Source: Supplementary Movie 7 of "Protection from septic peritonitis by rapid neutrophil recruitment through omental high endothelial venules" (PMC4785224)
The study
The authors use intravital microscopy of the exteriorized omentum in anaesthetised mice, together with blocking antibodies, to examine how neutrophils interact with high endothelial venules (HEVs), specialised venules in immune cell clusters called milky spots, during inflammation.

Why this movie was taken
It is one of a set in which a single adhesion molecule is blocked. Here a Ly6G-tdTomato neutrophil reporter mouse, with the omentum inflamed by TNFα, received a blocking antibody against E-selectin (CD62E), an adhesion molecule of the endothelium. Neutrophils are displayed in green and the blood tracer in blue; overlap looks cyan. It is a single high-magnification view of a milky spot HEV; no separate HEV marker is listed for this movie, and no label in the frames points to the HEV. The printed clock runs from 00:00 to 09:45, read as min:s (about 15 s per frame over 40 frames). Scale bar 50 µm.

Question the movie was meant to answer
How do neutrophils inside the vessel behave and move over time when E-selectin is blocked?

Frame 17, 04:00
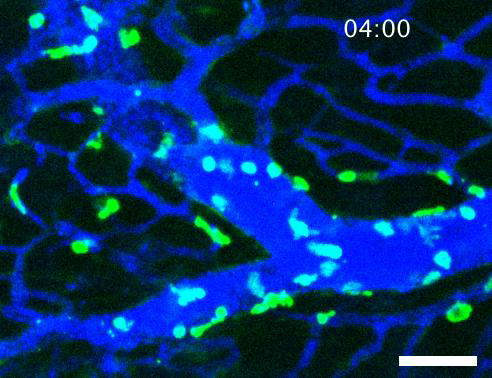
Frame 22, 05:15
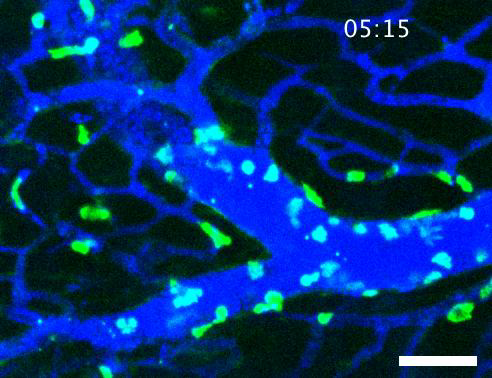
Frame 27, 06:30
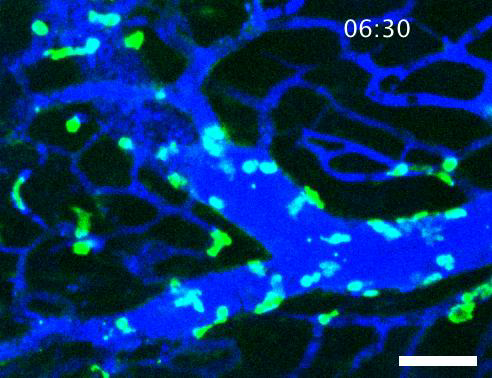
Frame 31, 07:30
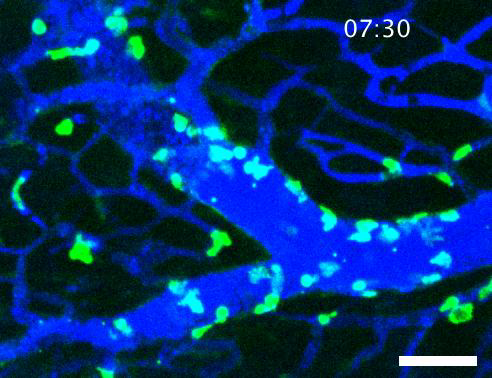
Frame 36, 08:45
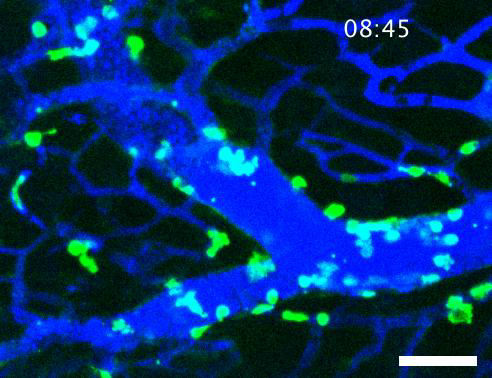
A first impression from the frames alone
A crawling neutrophil may leave a faint neutrophil-marked trail that stays put and fades over minutes. Seen: a dim streak of neutrophil signal, roughly 15 µm long, lies beside the branching neutrophil from about 05:15. It is separate from the cell by about 06:45, after the cell has moved away. It stays at nearly the same site through about 08:15-08:30 while weakening. The notes do not explain it. Established: migrating neutrophils can leave membrane-rich trails, retraction fibres or migrasomes that carry cues for other leukocytes. Inference: this could be such a deposit in omental tissue. The main alternatives are a process of an out-of-focus cell, or a dim second cell, since faint haze was already near the cell by about 03:30-04:15.

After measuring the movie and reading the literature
Faint streak may be a second, dim cell
A faint streak that seems to be left behind by a crawling neutrophil is real, but in this one event it was already at its full length about three minutes before the neutrophil moved off it, so it is not a trail laid down as the cell left and may be a dim second cell or a thin process of the same cell.

The test that would settle this, a z-stack or a membrane label, is missing, and there is one event in one movie. What can be tested is the order of events, and it goes against a trail laid down by a departing cell.

Seen. A dim green streak lies beside a branching neutrophil, loses contact with it at about frames 26-28, keeps its place and is gone by frame 36. Its peak is 43-66 grey levels above background, against a spread near 4.5. It is not drift, tracer bleed-through or general bleaching.

Seen. The upper site was empty from frame 5 to 13. Haze then appears at frame 14 (03:15), on one side of the bright cell only. With the bright cell masked, the signal spans positions 8-33 along the axis at frame 14, 7-39 at frame 16, and 8-39 when isolated at frames 28-29. The neutrophil later crosses it, hides its lower part and moves off, uncovering an object that was already there. The object also forms a loop at frame 18 and a fan at frame 28, and loses about 70% of its signal in one 15 s step.

Inferred. A dim or out-of-focus second cell explains this best (about 50%). One comparator supports the idea: in the right-hand capillary arcade a dim object of similar integrated signal separates from a bright neutrophil and then travels by itself. Against it, the streak never travels, shows no cell body, and starts just as the bright neutrophil rounds up. A thin process of that same neutrophil therefore remains a serious rival (30%). A deposited trail gets about 12%.

How common. Of 25 tissue patches vacated by bright signal, only this one kept a streak; three others with raised residual proved to be bright cells, neighbours or background on inspection. Patches are not independent cells, so this is no rate per neutrophil. The other movies opened cannot test it fairly.

Known. Stretched uropods and fragments at inflamed vessel walls are described in mouse cremaster (PMC13694715), and 1 um neutrophil migrasomes in liver vessels (PMC11251984). The source paper uses this movie for intraluminal crawling; Figures 1-3, Supplementary Fig. 3 and the text read do not report the streak.

The streak is real, its start was misdated by two minutes, and the trail or migrasome reading is not supported. Fate, cause and any effect on other leukocytes are untested.

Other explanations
1) Off-focus or thin process of the same neutrophil, for example a tail held at the capillary, later pinched off; about 30%. For: onset with rounding at frames 13-14; contact until about frame 25, when the lower end meets the cell's right-hand process. Against: the far tip is fixed from the start; the object persists and reshapes for about 2 min after contact ends.
2) Deposited membrane/cytoplasm trail (first reader); about 12%. For: stationary, fading, and the lower half lies where the cell had been in frames 6-13. Against: full length ~3 min before departure; upper half not covered for nine frames before onset, and although the cell's tail covered it at frames 1-4 the site then read zero; reshaping; 70% loss in one step.
3) Neutrophil material in a resident perivascular cell; about 5%. A static tracer-positive patch lies at x~103, y~209 throughout. Against: the streak is longer than the patch and mostly offset from it.
4) Display, bleed-through, splice or drift artefact; about 3%. Drift is corrected; the tracer patch is constant while green comes and goes.

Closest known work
Nearest opened: PMC13694715 (opened by keyword): neutrophil uropods stretched from vessel walls and neutrophil fragments in TNF-inflamed mouse cremaster, more so without GPR84. Same: neutrophil-derived tails and fragments at vessels after TNF. Differs: attachment and structure resolved there; here neither attachment nor deposition is shown. Left as new: only the possible setting (omental tissue, E-selectin blocked), and only if a future z-stack showed a tail.
PMC11251984 (opened by keyword): neutrophil migrasomes of about 1 um in liver vessels, increased by infection or LPS. Differs: far smaller, intravascular.
PMC11196655 (opened by keyword): 3D imaging of diapedesis in omentum; no trail report in the passages found.
PMC7683517 (opened by keyword): review of neutrophil intravital microscopy; no deposited trails in the passages found.
PMC10431918 (opening only): CD31 promotes uropod detachment. PMC6456621 (opening only): extravasation hotspots.
CXCL12-bearing neutrophil trails in influenza are recalled only; search 32 did not return the original paper.

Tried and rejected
Optical halo (rejected: one-sided). General bleaching or field defocus as the cause of fading (no support). Tracer bleed-through (rejected). Residue of the cell's tail from frames 1-4 (rejected: site read zero for nine frames). Search for detached dim objects in the main movie: recovered this streak (frames 28-34) and the moving arcade object, plus many vessel-wall patches not checked one by one. Vacated-site test: recovers this streak; no second one. Same type of detached-object search in Movie 8: only short-lived or patchy, unverified hits.

